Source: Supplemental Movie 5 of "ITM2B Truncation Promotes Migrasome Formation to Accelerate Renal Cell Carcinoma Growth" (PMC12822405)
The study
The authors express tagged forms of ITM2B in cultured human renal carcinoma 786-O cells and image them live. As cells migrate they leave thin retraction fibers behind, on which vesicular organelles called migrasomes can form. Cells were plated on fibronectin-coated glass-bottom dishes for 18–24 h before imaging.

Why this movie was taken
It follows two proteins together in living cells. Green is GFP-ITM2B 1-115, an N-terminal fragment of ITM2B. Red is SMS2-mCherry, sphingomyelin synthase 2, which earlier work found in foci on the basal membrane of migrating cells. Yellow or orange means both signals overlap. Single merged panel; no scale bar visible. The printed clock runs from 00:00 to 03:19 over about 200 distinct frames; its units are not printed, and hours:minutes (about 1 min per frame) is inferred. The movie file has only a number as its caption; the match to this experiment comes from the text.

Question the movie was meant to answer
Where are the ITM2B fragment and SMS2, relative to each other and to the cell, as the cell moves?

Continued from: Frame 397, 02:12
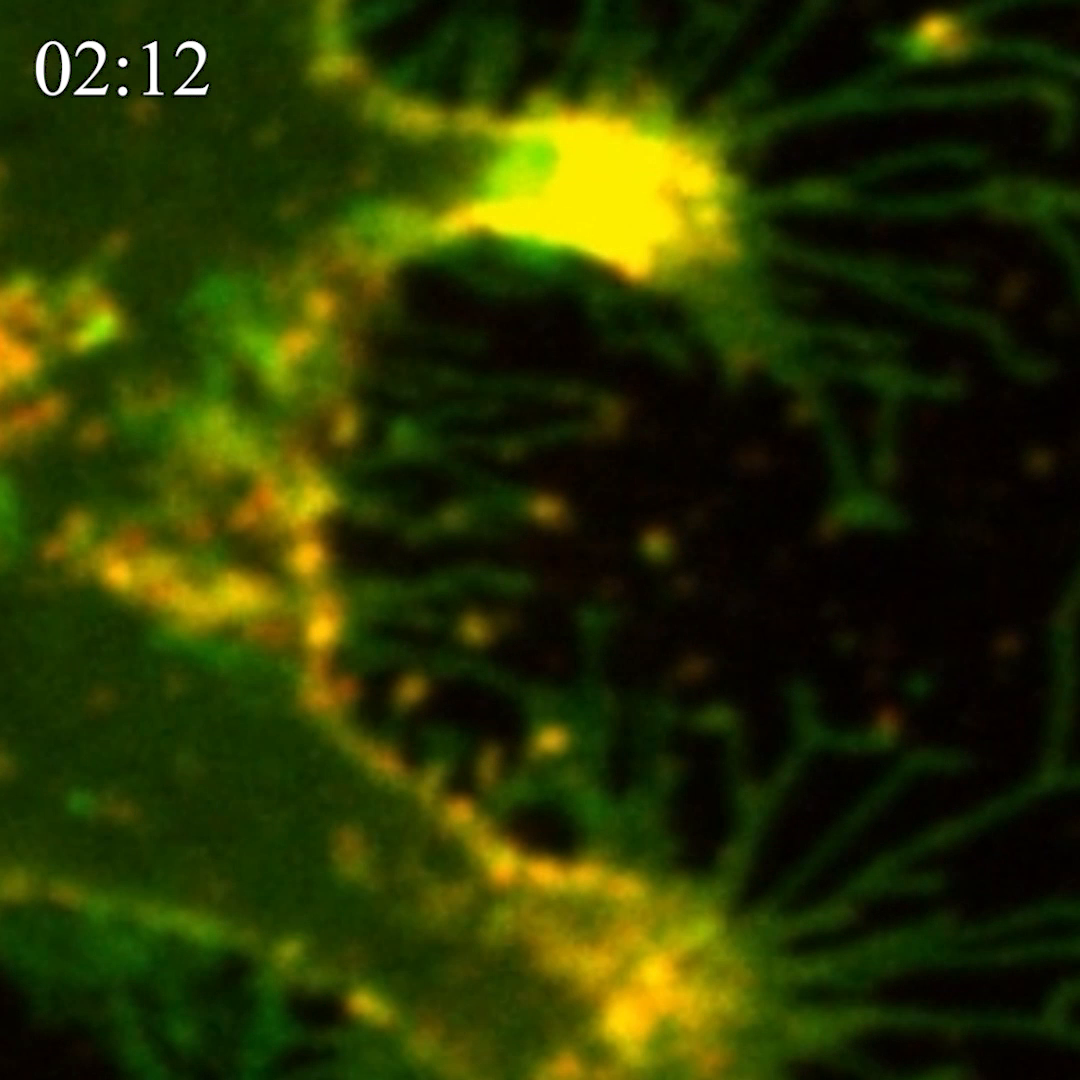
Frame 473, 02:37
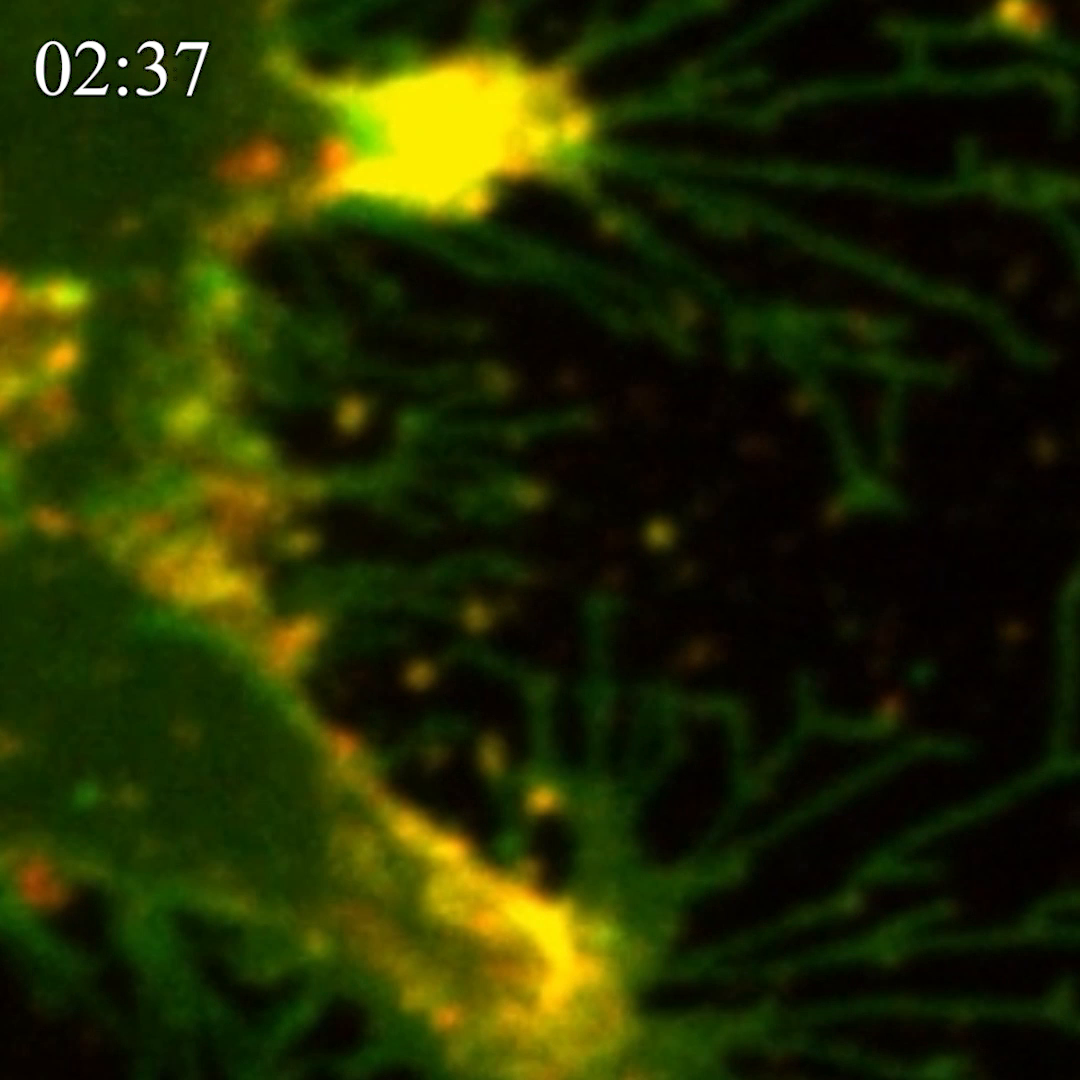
The cell keeps drawing in its bay and both flanks and leaves another mixed punctum behind. That punctum lay at the middle rim at 02:12, was just outside it by 02:24, and holds nearly its place while the rim withdraws further. Several older puncta also stay put and keep the same diameter, supporting substrate anchoring without swelling. Anchoring is not universal: the punctum near the lower flank slides toward it, while the one beyond the tail keeps moving outward, perhaps carried by shifting fibers.

The tail retracts into a compact knob, and the lower flank gathers both proteins along its bay-facing ridge. Their thin sheets give way to longer fibers dominated by ITM2B fragment. SMS2 remains concentrated in spots, but the fibers cover far more area, so even their dim signal, if it is truly SMS2, could add up to more of the protein than the spots hold.

SMS2-rich bodies appear at the opposite edge from 02:16 and the tail's neck from 02:24, probably endosomes or lysosomes brought there or into focus. Mixed compartments persist deeper inside the cell.

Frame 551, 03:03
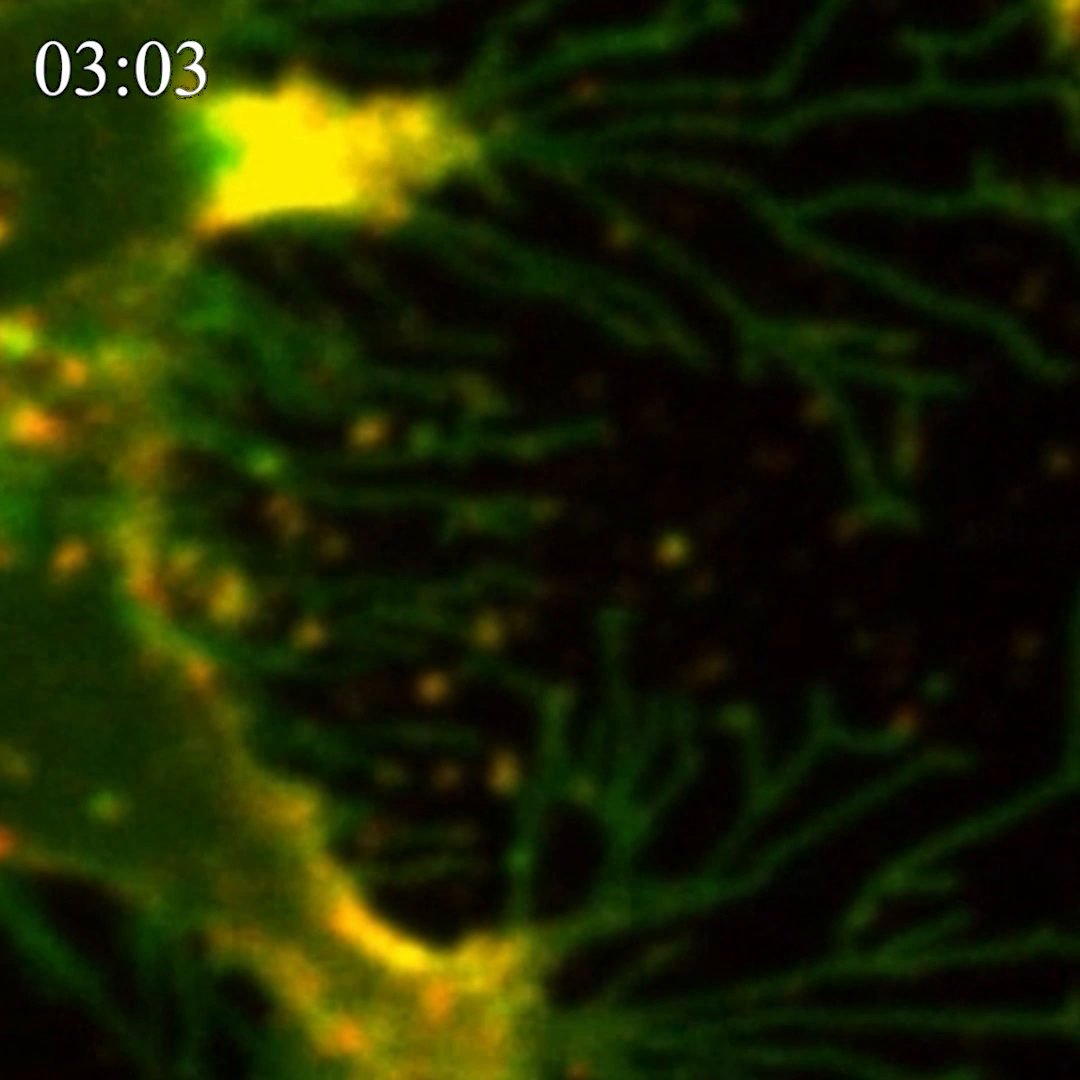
The cell keeps retracting, and part of its rim stays behind on the substrate. As the bay's rim tightens into a thin, smooth arc, a cluster of mixed puncta from the rim-associated network holds its place and by 03:03 lies at or just outside the edge. At least this part of the network is therefore probably basal membrane foci rather than mobile endosomes. One released punctum, outside from about 02:50, carries mostly ITM2B fragment, so I generalized too far in treating shed spots as mixed.

The tail knob draws steadily inward, and SMS2-rich bodies at its neck move inward too before disappearing by 02:50. The lower flank's thin sheet collapses into fragment-rich fibers while both proteins concentrate along its rounded bay edge, again perhaps by membrane compaction.

Older puncta remain anchored without clear swelling. The punctum that had been sliding toward the lower flank reaches the flank's margin at about 02:56 and is no longer distinct from 02:59, so the cell has probably taken it back, as can happen when a fiber still connects a spot to the edge.

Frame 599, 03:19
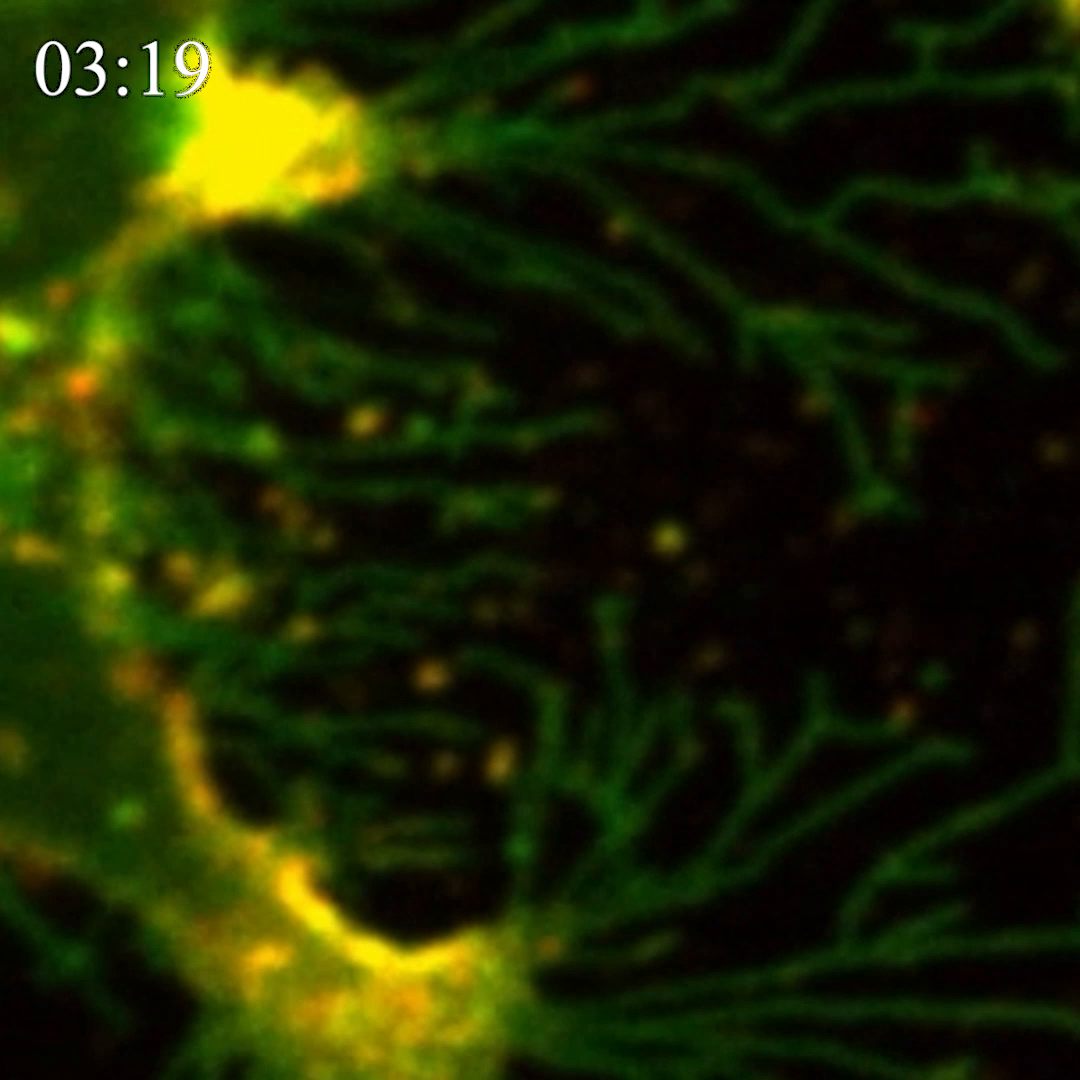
The cell keeps retracting to the end and now clearly separates from most of the cluster of mixed puncta, which hold their place, allowing for field drift, while the rim draws away and leaves fibers between; one mixed punctum stays on the rim. This supports substrate-held basal membrane foci, though none visibly swells, so calling them migrasomes remains an inference.

The rim's lower stretch pulls in fastest, adding a small bay above a cusp that probably marks a lingering attachment. Both proteins stay concentrated there. The tail knob shortens as its tip withdraws, and the lower flank rounds up while its far side appears to bulge outward. An SMS2-rich body now at the rim barely moved; the rim came to it, so proximity to the edge need not mean outward delivery.

Across the movie, the fragment and SMS2 share the retracting rim and many shed puncta, where SMS2 is most enriched. The fibers are dominated by the fragment, and their weak SMS2-channel signal could be a little SMS2 or spill-over. Without full-length ITM2B here, its missing region's role is untested.

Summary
Migrating cells shed membrane at trailing edges as retraction fibers, on which migrasomes can form. Here a 786-O cell withdraws, with interruptions, leaving fibers and puncta on the substrate; it fills about 90% of the field at the start and 30% at the end. At 00:00 both tagged proteins crowd a central compartment cluster, probably Golgi plus endolysosomes, with SMS2-rich bodies around it. The cell's concave edge retracts by 00:25; a cusp gives way at about 00:40–00:45, and by 00:47 one rim carries both proteins. A first shed punctum splits, and its brighter half returns to the rim by 00:34. A thin sheet spreads back over old fibers from about 00:59 but has mostly withdrawn by 01:14. Mixed bodies travel from the cluster to the rim at 01:00–01:05, but a mixed body moves back inward by 01:09. From 01:52 the upper flank becomes a tethered tail, then a bright knob by 02:37, probably as adhesion resists contraction and membrane compacts. Most of the main cluster moves inward and leaves view after 02:08. Mixed puncta are left outside by 00:53, 01:52, 02:12 and 02:24; by 03:19 most of a cluster of puncta has been left behind. Many hold their places, at least one is probably taken back by 02:59, and none visibly swells.

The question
The movie answers this partly. Inside the cell, the fragment and SMS2 overlap in the central cluster (00:00, 00:47), although saturation may exaggerate this and some bodies are rich in only one protein. Both concentrate along the retracting rim, in the tail and in many puncta left behind (01:52, 02:37, 03:19). SMS2 is most enriched relative to the fragment in the shed puncta and also stands out along the rim. Fibers are dominated by the fragment; their dim SMS2-channel signal, in similar or lower proportion than on flat cell membrane, could be SMS2 or spill-over. The fragment therefore reaches the cell edge and shares many shed spots with SMS2. The movie does not establish that those spots are migrasomes, that the proteins interact, or that either one drives formation. It shows one cell, without full-length ITM2B or a migrasome marker.

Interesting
1. Shed puncta are about three times richer in SMS2 relative to the fragment than neighbouring fibers (02:12–03:19). Local membrane domains may concentrate SMS2, without needing to exclude it from fibers. The difference is clear, the cause uncertain, since spill-over limits what the dim fiber signal means. Image each protein alone, swap the fluorophores and compare both with a uniform membrane marker.

2. Foci behind the rim become shed puncta: part of the network holds its place from about 01:35 while the rim closes in, and the rim passes over a cluster from it by 03:19. The sites may be anchored before the edge leaves them. I am fairly confident of the anchoring, less of their identity. Image the basal surface by TIRF with TSPAN4 and integrin α5, then by electron microscopy.

3. Shedding can be reversed: half of the first candidate travels back along its fiber by 00:34, another spot is re-covered by 01:01, and one reaches the lower flank at 02:56 and vanishes. Spots may be lost for good only once held by the substrate or cut off from the cell. The first return is clear, the last fate less so. Image fiber continuity and integrins together, and test whether photobleached spots recover from the cell.

